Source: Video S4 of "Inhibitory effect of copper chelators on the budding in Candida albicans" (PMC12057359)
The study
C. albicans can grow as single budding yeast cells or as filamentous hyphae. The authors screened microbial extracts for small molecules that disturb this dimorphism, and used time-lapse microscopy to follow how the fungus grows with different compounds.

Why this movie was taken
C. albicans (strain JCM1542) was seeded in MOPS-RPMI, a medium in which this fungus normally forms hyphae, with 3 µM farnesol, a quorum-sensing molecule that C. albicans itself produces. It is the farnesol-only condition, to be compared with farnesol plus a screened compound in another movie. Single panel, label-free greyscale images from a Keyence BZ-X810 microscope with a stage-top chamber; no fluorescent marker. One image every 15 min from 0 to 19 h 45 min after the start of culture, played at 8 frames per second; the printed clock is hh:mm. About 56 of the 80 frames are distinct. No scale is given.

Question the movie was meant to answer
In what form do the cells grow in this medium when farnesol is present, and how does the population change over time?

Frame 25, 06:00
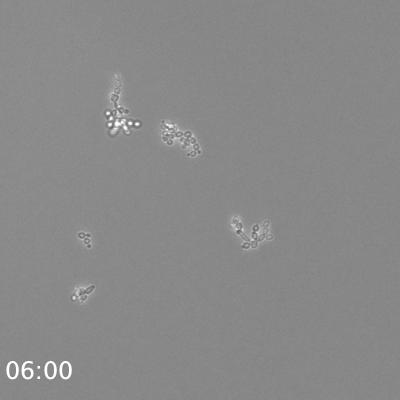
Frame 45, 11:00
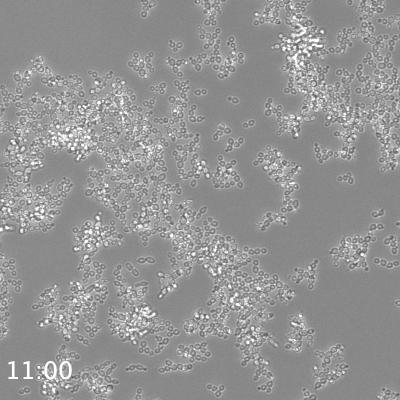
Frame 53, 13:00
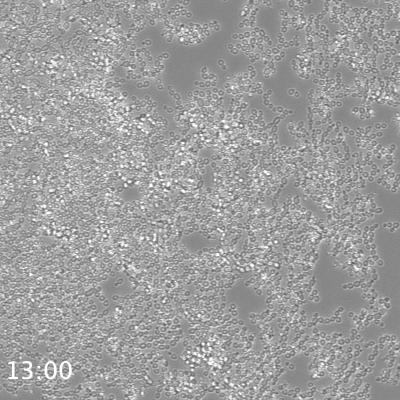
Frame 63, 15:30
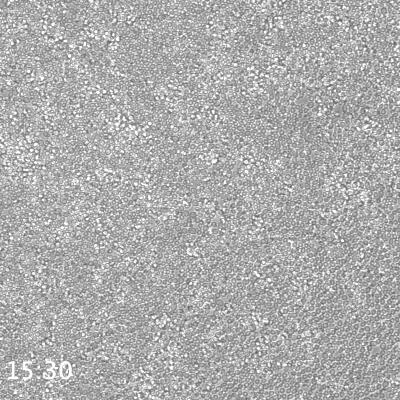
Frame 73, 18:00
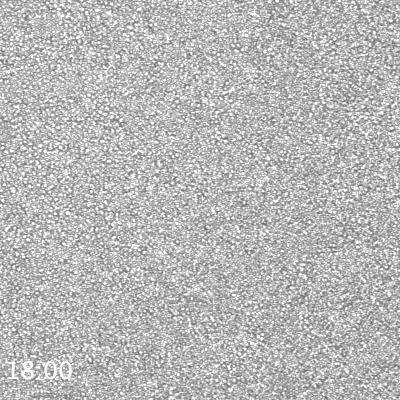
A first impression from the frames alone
Raised, bright cell patches reappear at the sites of the anchored founder lineages for hours while cells around them are reshuffled. Seen: the first anchored lineage gains bright, out-of-focus distal cells at 4:30 to 6:00. In most of the images shown from 9:30 to about 14:30, a bright patch or ridge lies at or near the same place, although drifting rafts rearrange much of the field. At 11:00 the brightest cells lie somewhat to one side, so persistence is not perfect. The few cells left at the second site at 6:00 are matched by a compact, partly bright cluster at nearly the same place at 9:30. The notes say that successive images share almost no pattern until about 16:00. A coarse height pattern could persist while individual cells turn over. Inference: a firmly attached founder may act as a holdfast that retains daughters and traps passing rafts, leaving a mound embedded in the later lawn. The 6:00 to 9:30 images are not shown here, and only two sites exist, so coincidence is possible.

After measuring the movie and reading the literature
Two anchored founders; one seeds a lasting mound
In one Candida culture where farnesol keeps most cells as drifting yeast, two of five early lineages stayed fixed to the dish for hours, and one of those two sites remained a bright, probably raised, cell mound until about 15 h.

First, what could not be tested: there is one farnesol-only movie, no z-stack, no lineage label and no flow or mutant test. Height, adhesion mechanism and the founder's presence under the late mound are inference.

With farnesol most Candida here bud as yeast and drift between 15-minute images. Of five lineages seen in the first hours, two keep their place. The first reader saw bright patches return at those sites and asked whether this was chance. The frames it could not see show that both colonies were there throughout.

At the upper-left site the founder and dark tube can be recognised to about 9:45, by eye with weak template support. Bright, out-of-focus daughters collect from 4:30, before any raft arrives. The site is among the brightest 3% of positions in every image from 4:30 to 10:45, drops at 11:00, and is again the field-wide maximum averaged over 12:00-15:00 after large-scale gradients are removed. From 15:15 it averages no brighter than the lawn. The late ridge also follows the edge of a large sheet, so edge crowding may explain part of it.

At the lower-left site most of the colony is lost between 5:30 and 5:45. One rod-shaped cell with attached cells stays. The rod is recognised at the same place and angle, with gaps in the template match, to about 13:15-13:30. Its bright patch fades by about 11:30. A lasting mound thus formed at one of two sites, and anchorage can outlast the mound.

Trapping is not supported. One large raft docked at the first site at 8:15-8:45, raising the connected area about 2.4-fold, and had largely gone by 9:15. Another passed the second site unheld. None of these two encounters lasted; later sheet mergers could not be counted.

Without farnesol, five of five visible founders stay fixed and become dense patches, though contrast fades late. With SF2768 plus farnesol neither of two clusters persisted, but the second drug confounds that control. A third elongated lineage in the farnesol movie drifted, so elongation alone is not enough.

The paper states attachment and pseudohyphal outgrowth in plain medium; for farnesol it states yeast growth, and Fig 3A follows no site. Hyphal growth is already known to improve adhesion maintenance (PMC6707306), and pioneer cells to anchor biofilms. What remains is a small new case: two fixed lineages, one lasting mound, in one unreplicated movie.

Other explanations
1. Founder durably traps passing rafts and so builds the mound (about 15%). For: one raft merges at frames 34-36; larger sheets fuse from frame 39. Against: 0 of 2 closely examined encounters gave lasting capture.
2. Coincidence with a generally bright left side (about 15% for the late site-1 patch). For: left third is brighter, only one of two sites shows the late patch, coarse brightness persists from frame to frame across the whole field. Against: site 1 is the detrended field maximum in 38-43 and again in 49-61.
3. Edge of a large sheet beside a gap, where cells pile up (about 35% as the main cause of the 12:00-15:00 ridge). For: the ridge follows the gap edge, and at 11:00 the peak was elsewhere. Against: the same place was the peak at 9:15-10:30, before the sheet.
4. Illumination or optical artefact (under 3%): site 1 is ordinary in frames 62-80.
5. Stage drift or repeated frames (under 2%): the rod stays within about 1-3 px, and all frames differ.
Rivals 2 and 3 concern only the late patch and can act together with anchoring.

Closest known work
Nearest: PMC6707306 (opened at passages). Same: real-time imaging of C. albicans; hyphal morphogenesis raises adhesion maintenance, hyperfilamentous strains detach less, cells attach to already attached cells, dispersed cells arise mainly from lateral yeast on hyphae. Differs: imposed flow, no farnesol, no single founder followed into a later mound in the passages read. What is left as new is only the setting: two fixed lineages within a mostly drifting farnesol-treated population.
PMC12421812 (opened at passages): adhesive Goliath 'pioneer' cells anchor biofilms; different cell type and zinc restriction.
PMC6173444 (opened at passages): hyphal microcolonies under flow, adhesion maintenance important; no farnesol.
PMC7595616 (abstract only, not opened): germinated cells adhere up to 56.8-fold more strongly than yeast to plasma-coated catheter tubing.
PMC12057359 (source, opened): attachment before pseudohyphal outgrowth in plain medium.

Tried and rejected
Site-1 founder template after frame 40: no better than chance windows. Site-2 template in 33-34, most of 38-45 and 49-51: not distinguishable, so those frames rest on eye. Bright-peak distance: uninformative once peaks crowd, and not significant in many late frames. Site 2 as a lasting mound: rejected after about 11:30. Durable raft capture: 0 of 2. Coarse persistence special to founder sites: not so from 11:15; correlation stays similar with site 1 excluded (e.g. 0.50 against 0.42 at frame 46). One automatic S1 'founder' (y 181, x 231) matched no visible colony; treated as spurious, rank near chance.

